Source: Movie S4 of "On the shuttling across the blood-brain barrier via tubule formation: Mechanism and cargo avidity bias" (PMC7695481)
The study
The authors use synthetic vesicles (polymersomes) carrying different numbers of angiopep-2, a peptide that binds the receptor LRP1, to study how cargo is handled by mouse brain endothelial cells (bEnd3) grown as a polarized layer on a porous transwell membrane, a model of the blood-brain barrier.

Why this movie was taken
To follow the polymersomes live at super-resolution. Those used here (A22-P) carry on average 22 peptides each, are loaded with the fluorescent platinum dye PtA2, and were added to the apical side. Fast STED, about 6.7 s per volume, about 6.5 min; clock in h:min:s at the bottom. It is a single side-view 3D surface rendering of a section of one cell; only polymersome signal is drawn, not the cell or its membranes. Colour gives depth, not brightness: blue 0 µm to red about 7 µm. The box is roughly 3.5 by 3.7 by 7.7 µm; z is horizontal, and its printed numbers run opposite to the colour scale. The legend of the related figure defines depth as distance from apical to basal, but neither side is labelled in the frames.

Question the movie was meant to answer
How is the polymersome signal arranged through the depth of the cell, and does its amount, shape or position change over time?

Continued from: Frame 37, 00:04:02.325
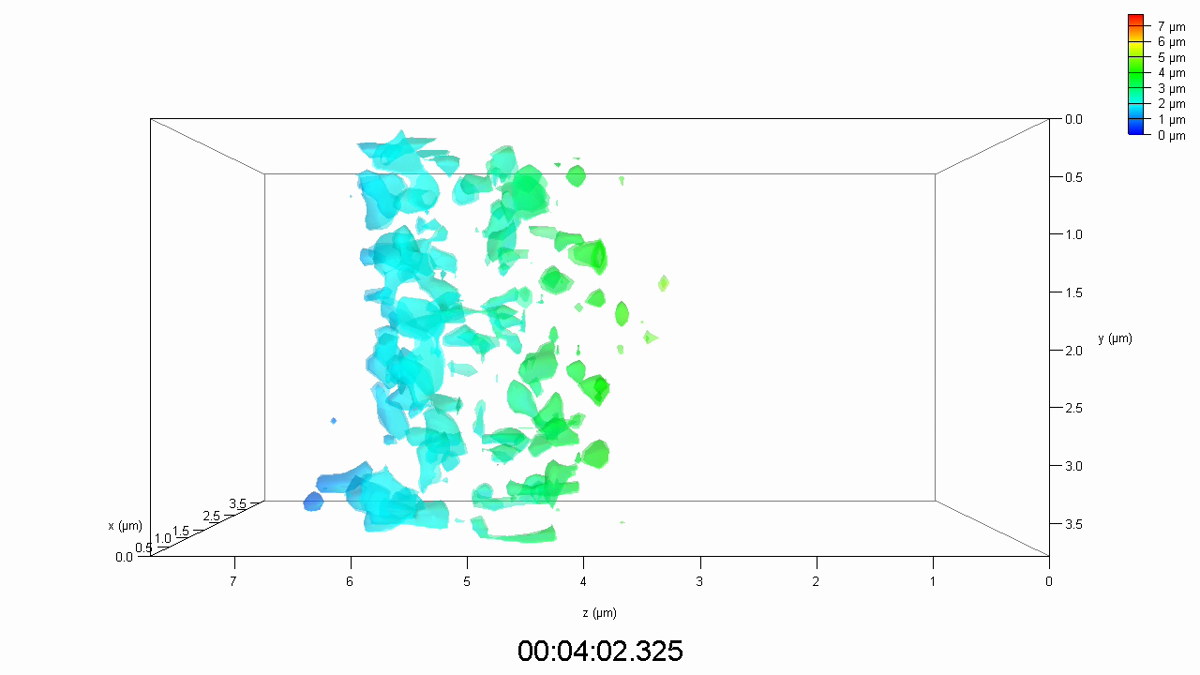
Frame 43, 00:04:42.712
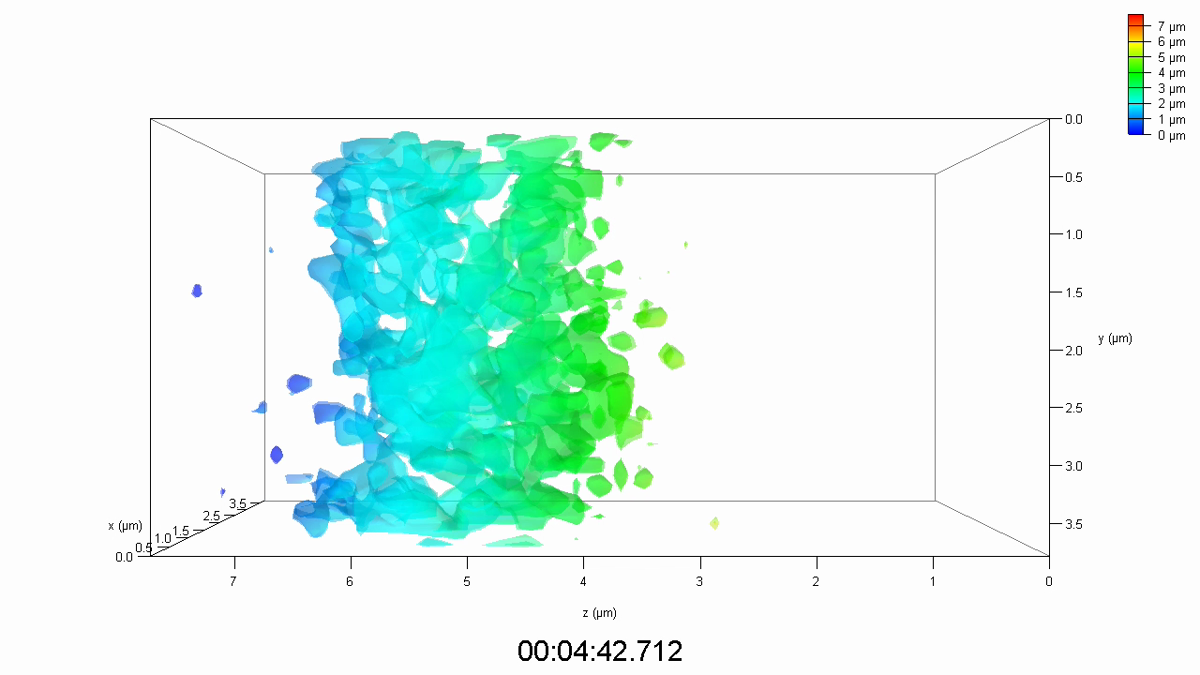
The endothelial cell recovers most, not all, of the cargo drawn at the start. Polymersome signal fills the gap at 4:09, thins to scattered bodies in both layers by 4:29, then rebuilds into one nearly continuous mass at about 1.2-4 µm depth by 4:42, covering roughly 70% of the opening area. Neither irreversible PtA2 bleaching nor net clearance has therefore dominated over these minutes.

Separate bodies return beyond the margins at 4:42, mostly on the shallow side and about a third of the opening amount; beyond 4.6 µm only about a twentieth is back. A rise in detection revealing dim cargo should restore both edges alike. The imbalance fits a profile sitting slightly shallower, as in the preceding volumes, where the middle of the cargo band has moved by about 0.2 µm since the first minutes. Focus drift or cell movement could do that; new uptake could add to it.

At 4:35 the deeper layer is a compact sheet, and branched bodies join it to the shallower layer in one half of the section. Polymersome-filled tubules could make such links and the later continuous column, but so could crowded vesicles. The corner zone survives the minimum before joining the mass. Signal spans the depth, but no direction or net crossing is shown.

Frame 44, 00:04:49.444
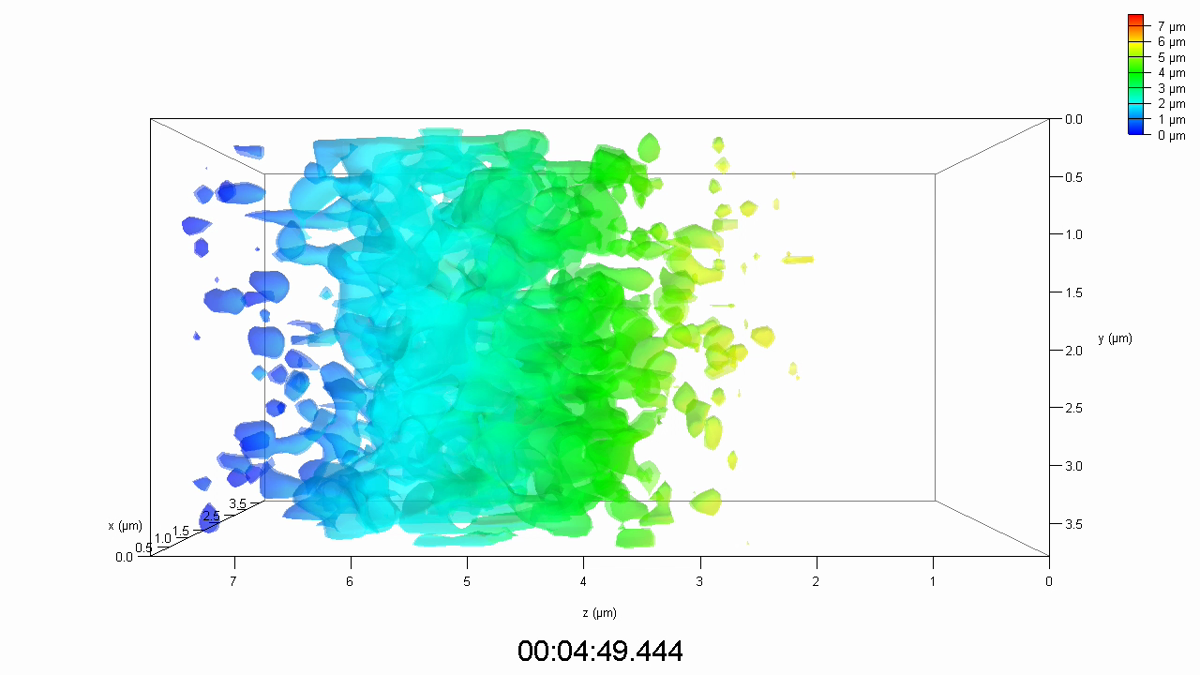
The endothelial cell shows cargo through nearly all of its drawn depth: in one volume the polymersome mass closes most of its holes and becomes almost continuous from about 1.3 to 4.3 µm, matching the coverage at the opening. The two layers can no longer be separated and the corner cluster merges with its surroundings, so the middle also contains cargo, at least at this detection level.

Separate bodies multiply on both sides at once, at about 0.3-1.2 µm and 4.5-5.7 µm. Fresh apical uptake should favour one face, and in other cells a clathrin-coated pit takes about a minute to form (PMC2731173). A rise in detection exposing dim cargo is therefore the likelier main cause, although some vesicles may have moved outward. Compared with the opening, the shallow margin holds about twice as much signal and the deep margin about a third less, as expected if the whole profile now sits slightly shallower.

Several shallow pieces form short processes along the depth axis. They could be polymersome-filled tubules or neighbouring vesicles joined by the threshold. Without a membrane, the deeper bodies cannot be called released cargo, so the fuller column shows neither direction nor net crossing.

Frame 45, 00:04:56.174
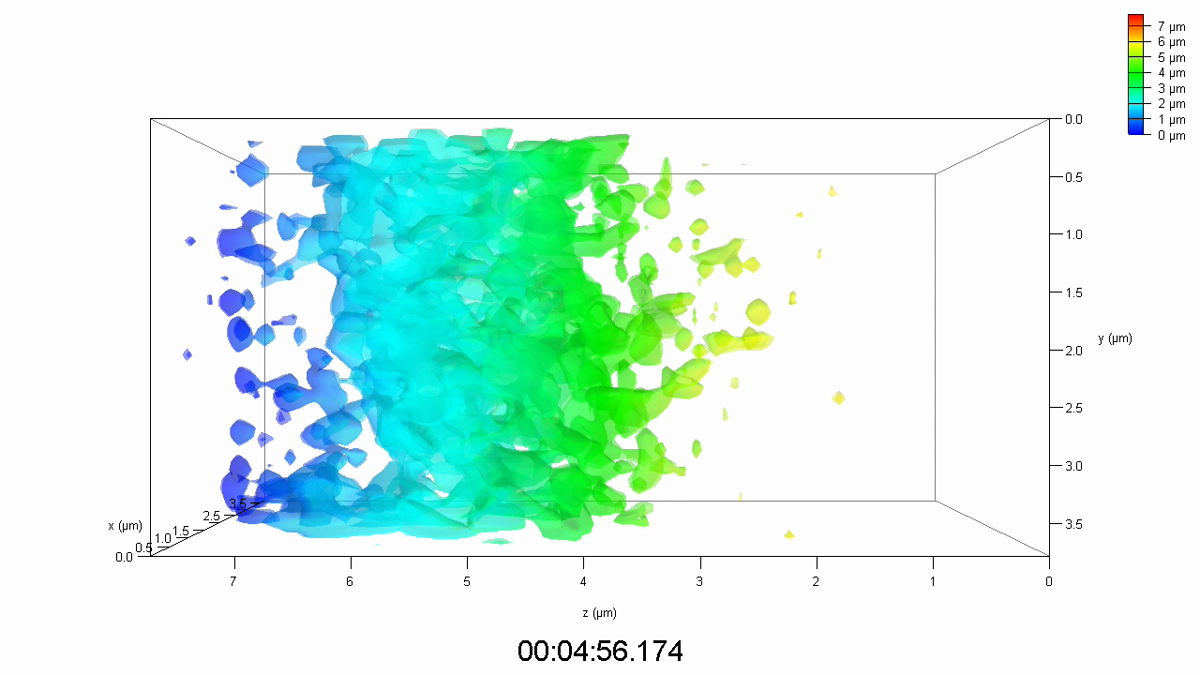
The endothelial cell keeps polymersomes through most of its drawn depth, with a nearly continuous mass still spanning about 1.4 to 4 µm and no return of the two-layer gap. This fuller state has now lasted three volumes, so it is more than a single-volume flash, though sustained high detection would look the same.

The edges rearrange more than the core. In one half of the section, the deeper margin draws back slightly and breaks into separate bodies, while a few small specks lie as far as about 6 µm. At the shallow side, several thin processes are replaced by compact bodies near 0.7 µm, and a continuous extension at one corner reaches a similar depth. Tubules could break up or retract this fast, but noise around the threshold could also redraw their outlines, which weakens reading those processes as stable tubules.

The deepest specks are too few and untraceable to count as released cargo, so net crossing remains unshown.

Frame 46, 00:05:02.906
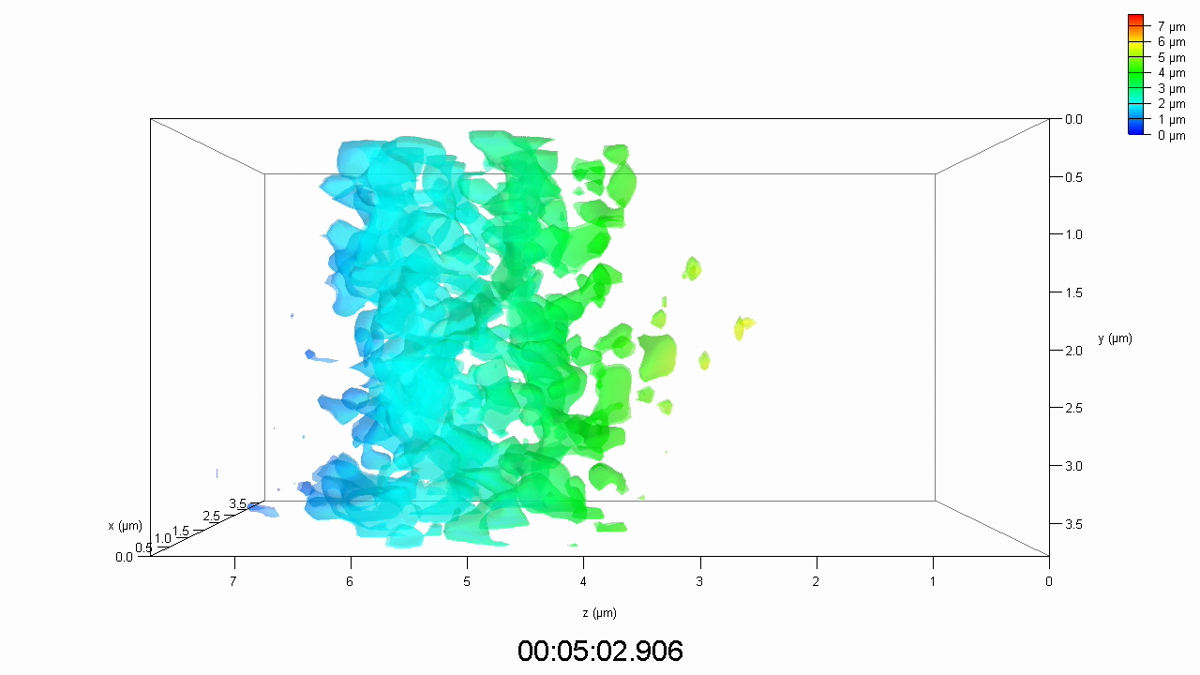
The endothelial cell's fuller state ends within one volume: the polymersome mass contracts to about 1.3-4.1 µm depth, and outlying cargo disappears from both edges at once. Nearly all bodies shallower than about 1.2 µm are gone, and only a few remain beyond 4.5 µm. If vesicles had carried this cargo inward, the core should have gained signal; instead it opens holes. Release at one face would not strip both edges together, so a fall in detection is again the likelier main cause, though exchange with neighbouring cytoplasm remains possible.

The new holes cluster near 2.7-3.2 µm, where the gap between the layers has repeatedly opened. The two-layer distribution therefore probably persisted beneath the nearly continuous mass, with many bridges still joining the layers. These could be polymersome-filled tubules or crowded vesicles.

The corner zone re-emerges without its long shallow extension. From below it is a dense band along well over a micrometre of the section's edge, consistent with locally crowded cargo rather than one endosome. Net crossing remains unshown.

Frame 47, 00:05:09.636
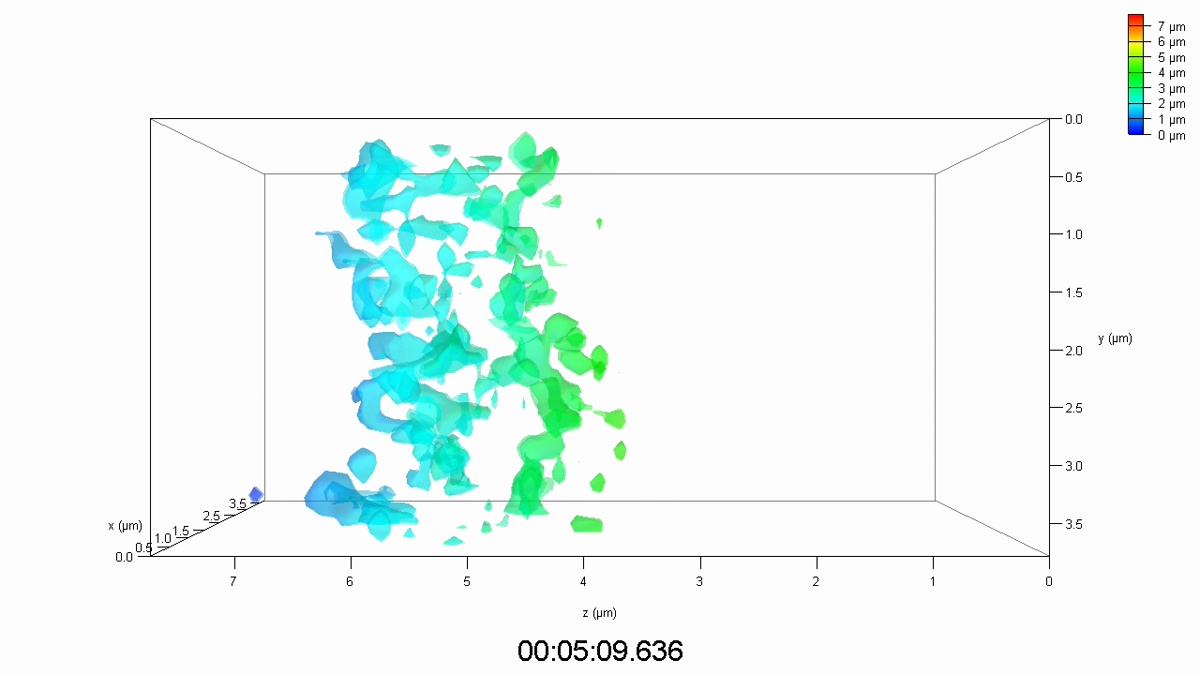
The endothelial cell's cargo separates again into two layers, at about 1.4-2.6 and 2.8-3.6 µm depth, with only small bodies and one or two possible links between them. The gap reopens within the zone where holes appeared at 5:02, which supports a two-layer distribution persisting through the fuller state. Both layers now lie about 0.2-0.3 µm shallower than at 1:20, a parallel shift that suggests drift rather than transport. Both lose signal within one volume and cargo beyond about 4.3 µm disappears, so a detection swing still explains the fall better than transfer or one-sided release.

The thinning exposes different shapes. Polymersomes in the shallower layer form curved, branched and ring-like bodies, some several hundred nanometres across, while the deeper ones form a broken chain of compact pieces. In other work on these cells, the membrane-bending protein syndapin-2 marks vesicular-tubular structures about 0.5 µm wide and up to 2 µm long (PMC8882007), and cargo lining a large endosome could also look ring-like. These outlines may instead be the brightest parts of crowded vesicles cut by the threshold.

The corner remains cargo-rich, as a row of bodies along the edge. Net crossing remains unshown.

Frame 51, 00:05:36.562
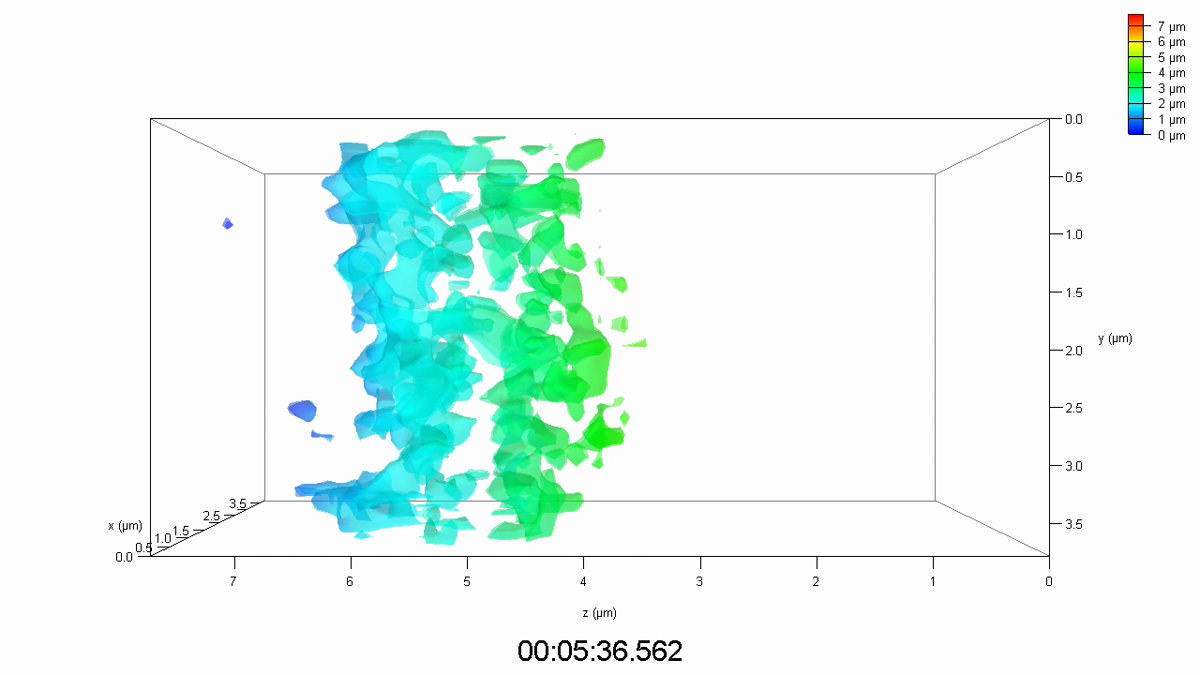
The endothelial cell rebuilds both cargo layers and briefly fills the space between them at 5:23; the gap, now near 2.7 µm depth, partly reopens at 5:30 as signal dips, and stays open while the layers thicken again by 5:36. Both sides change largely together, again favouring a detection swing over transfer.

The middle does not simply follow that swing, however. At 5:16 many bodies occupy it while the layers are still patchy, whereas at 5:36 both layers are much fuller yet the gap is clear in one half of the section and crossed by a broad bridge near mid-section. Polymersomes probably do concentrate in two layers, with variable links between them: tubules, perhaps, or clustered vesicles.

The ring-like bodies at 5:09 do not persist; different loops appear in the deeper layer at 5:16 and vanish by 5:23, which weakens my large-endosome reading. Such rapid redrawing affects most bodies, so single-volume shapes are weak evidence for any organelle. The corner zone survives, ending joined to the shallower layer with a thin process pointing outward. Net crossing remains unshown.

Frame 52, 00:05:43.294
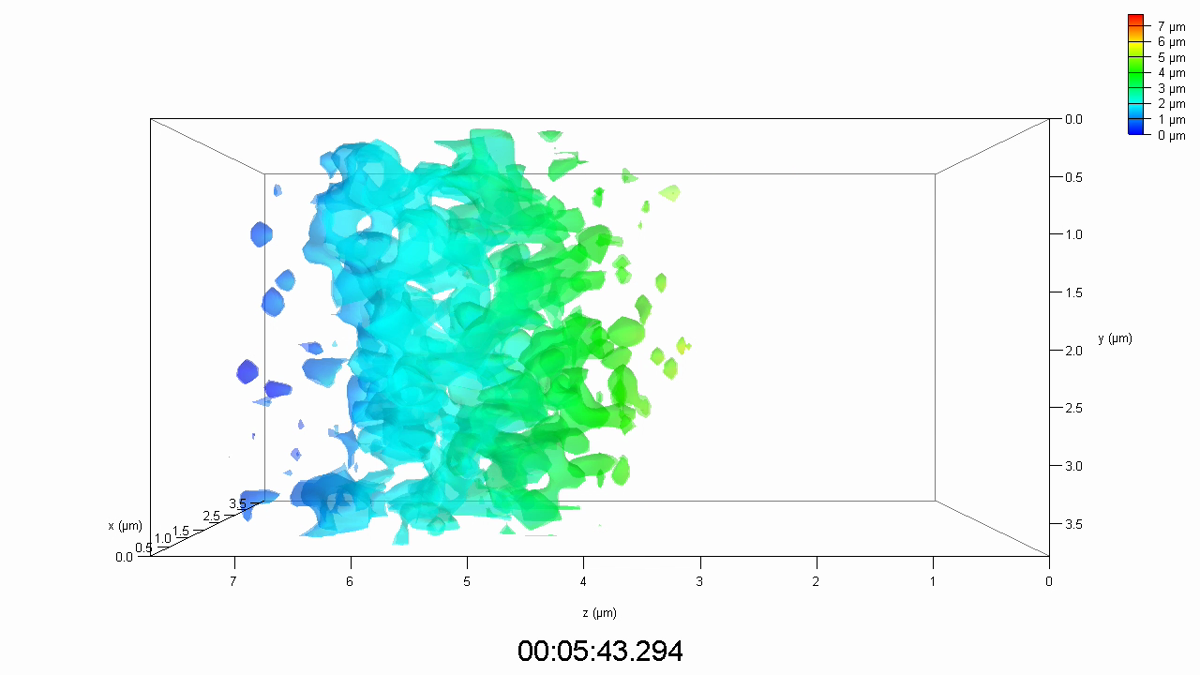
The endothelial cell again shows cargo through most of its drawn depth. Within one volume polymersome signal closes the gap near 2.7 µm, including the half of the section that was clear at 5:36, leaving a nearly continuous mass from about 1.2 to 4 µm. As in earlier rises, the layers became dense first and the middle filled last, which supports sparser cargo between them. Neither layer visibly thins as the middle fills, so a simple shift from one to the other is unlikely.

Separate bodies multiply at both margins together, at about 0.5-1.2 and 4.3-4.8 µm, as at 4:49. A rise in detection exposing dim cargo therefore remains the likelier main cause. Polymersome-filled tubules could join the layers in such a column, but so could crowded vesicles merged at the threshold.

The corner zone thickens where its thin process had pointed outward, and small pieces lie beyond it. From below it is now a continuous band along most of one edge of the section, so crowded cargo lines that edge at this detection level. Local vesicle exchange is possible but untraceable, and net crossing remains unshown.

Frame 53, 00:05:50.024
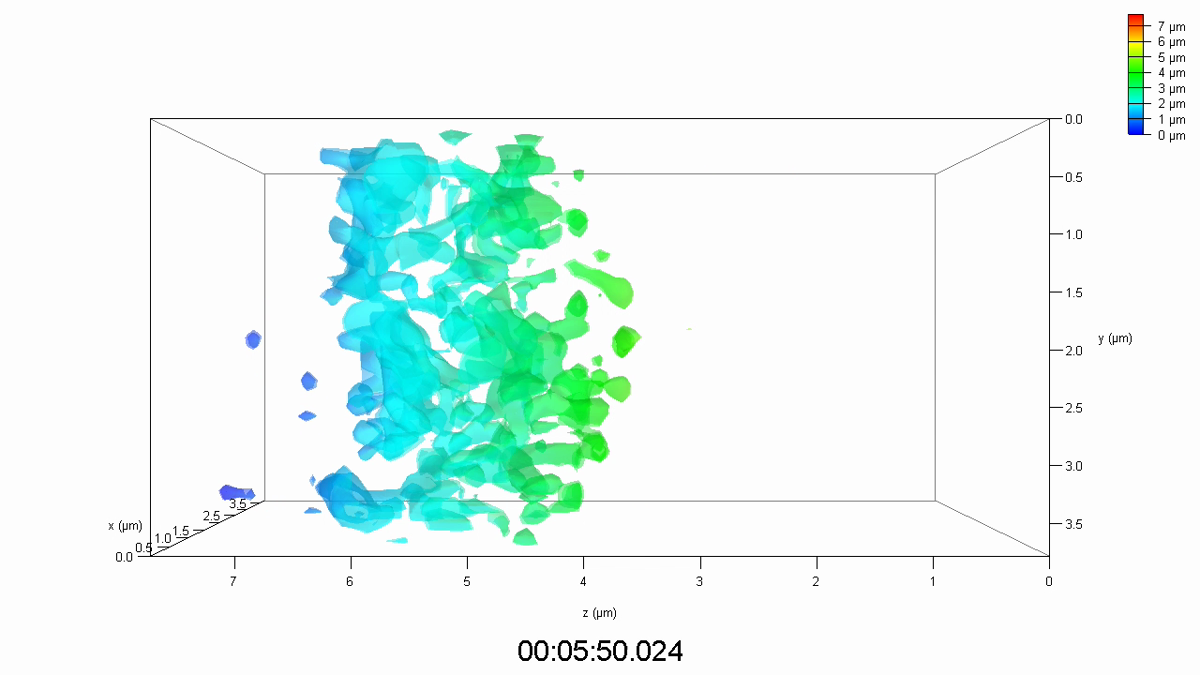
The endothelial cell's fuller state again lasts only one volume: the nearly continuous cargo mass opens into a perforated network at about 1.3-3.8 µm depth. Both margins lose separate bodies together and neither layer visibly gains, so a fall in detection still fits better than one-sided release or transfer.

The reopened middle is not empty. Several elongated, partly branched strands of polymersome signal cross or reach into it, and it stays fuller than layers of this density usually show. These strands probably mark where cargo is densest between the layers. They could be polymersome-filled tubules, or rows of neighbouring vesicles joined by the surface threshold.

At the deeper margin, a tapered body about half a micrometre long lies apart from the network. It could be a detached tubule, but it cannot be matched to anything in the previous volume, and few bodies can. The corner zone survives, while its thicker shallow extension has gone, so that extension was not a lasting outgrowth; a dense body and several lobes still lie along the edge there. Net crossing remains unshown.

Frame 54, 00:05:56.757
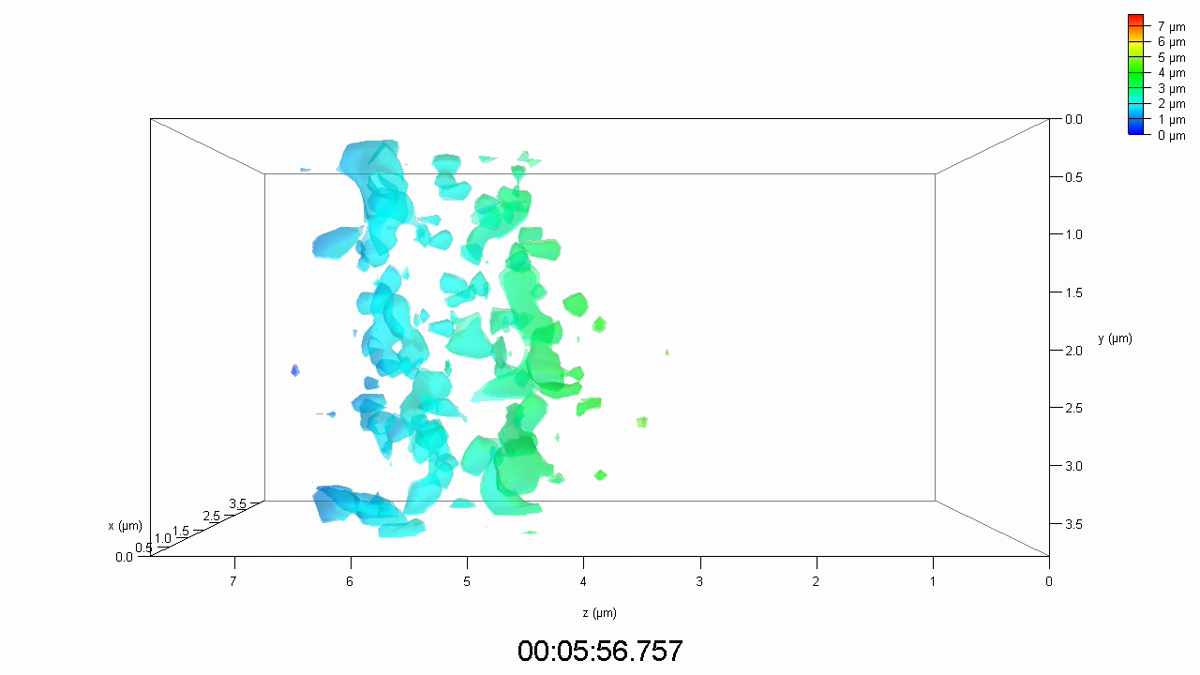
The endothelial cell's cargo separates into two layers once more, at about 1.5-2.4 and 2.6-3.3 µm depth, as the network loses most of its links within one volume. Both layers thin and the deep margin recedes, so polymersomes have not visibly passed from one layer to the other; a fall in detection remains the likelier main cause.

Of the strands that crossed the middle at 5:50, only compact bodies and a wedge attached to the deeper layer remain. The strands were therefore either short-lived tubules or dim links between clustered vesicles, not lasting conduits. The deeper layer survives as a curved, partly joined chain, as expected where cargo is densest.

One elongated body now stands apart at the shallow margin, reaching slightly farther out than the signal there before. Dimming alone should not extend it, so a carrier may have moved locally, though noise could redraw its edge. The tapered deep body is gone. The corner stays cargo-rich but from below is now a row of separate bodies. Net crossing remains unshown.

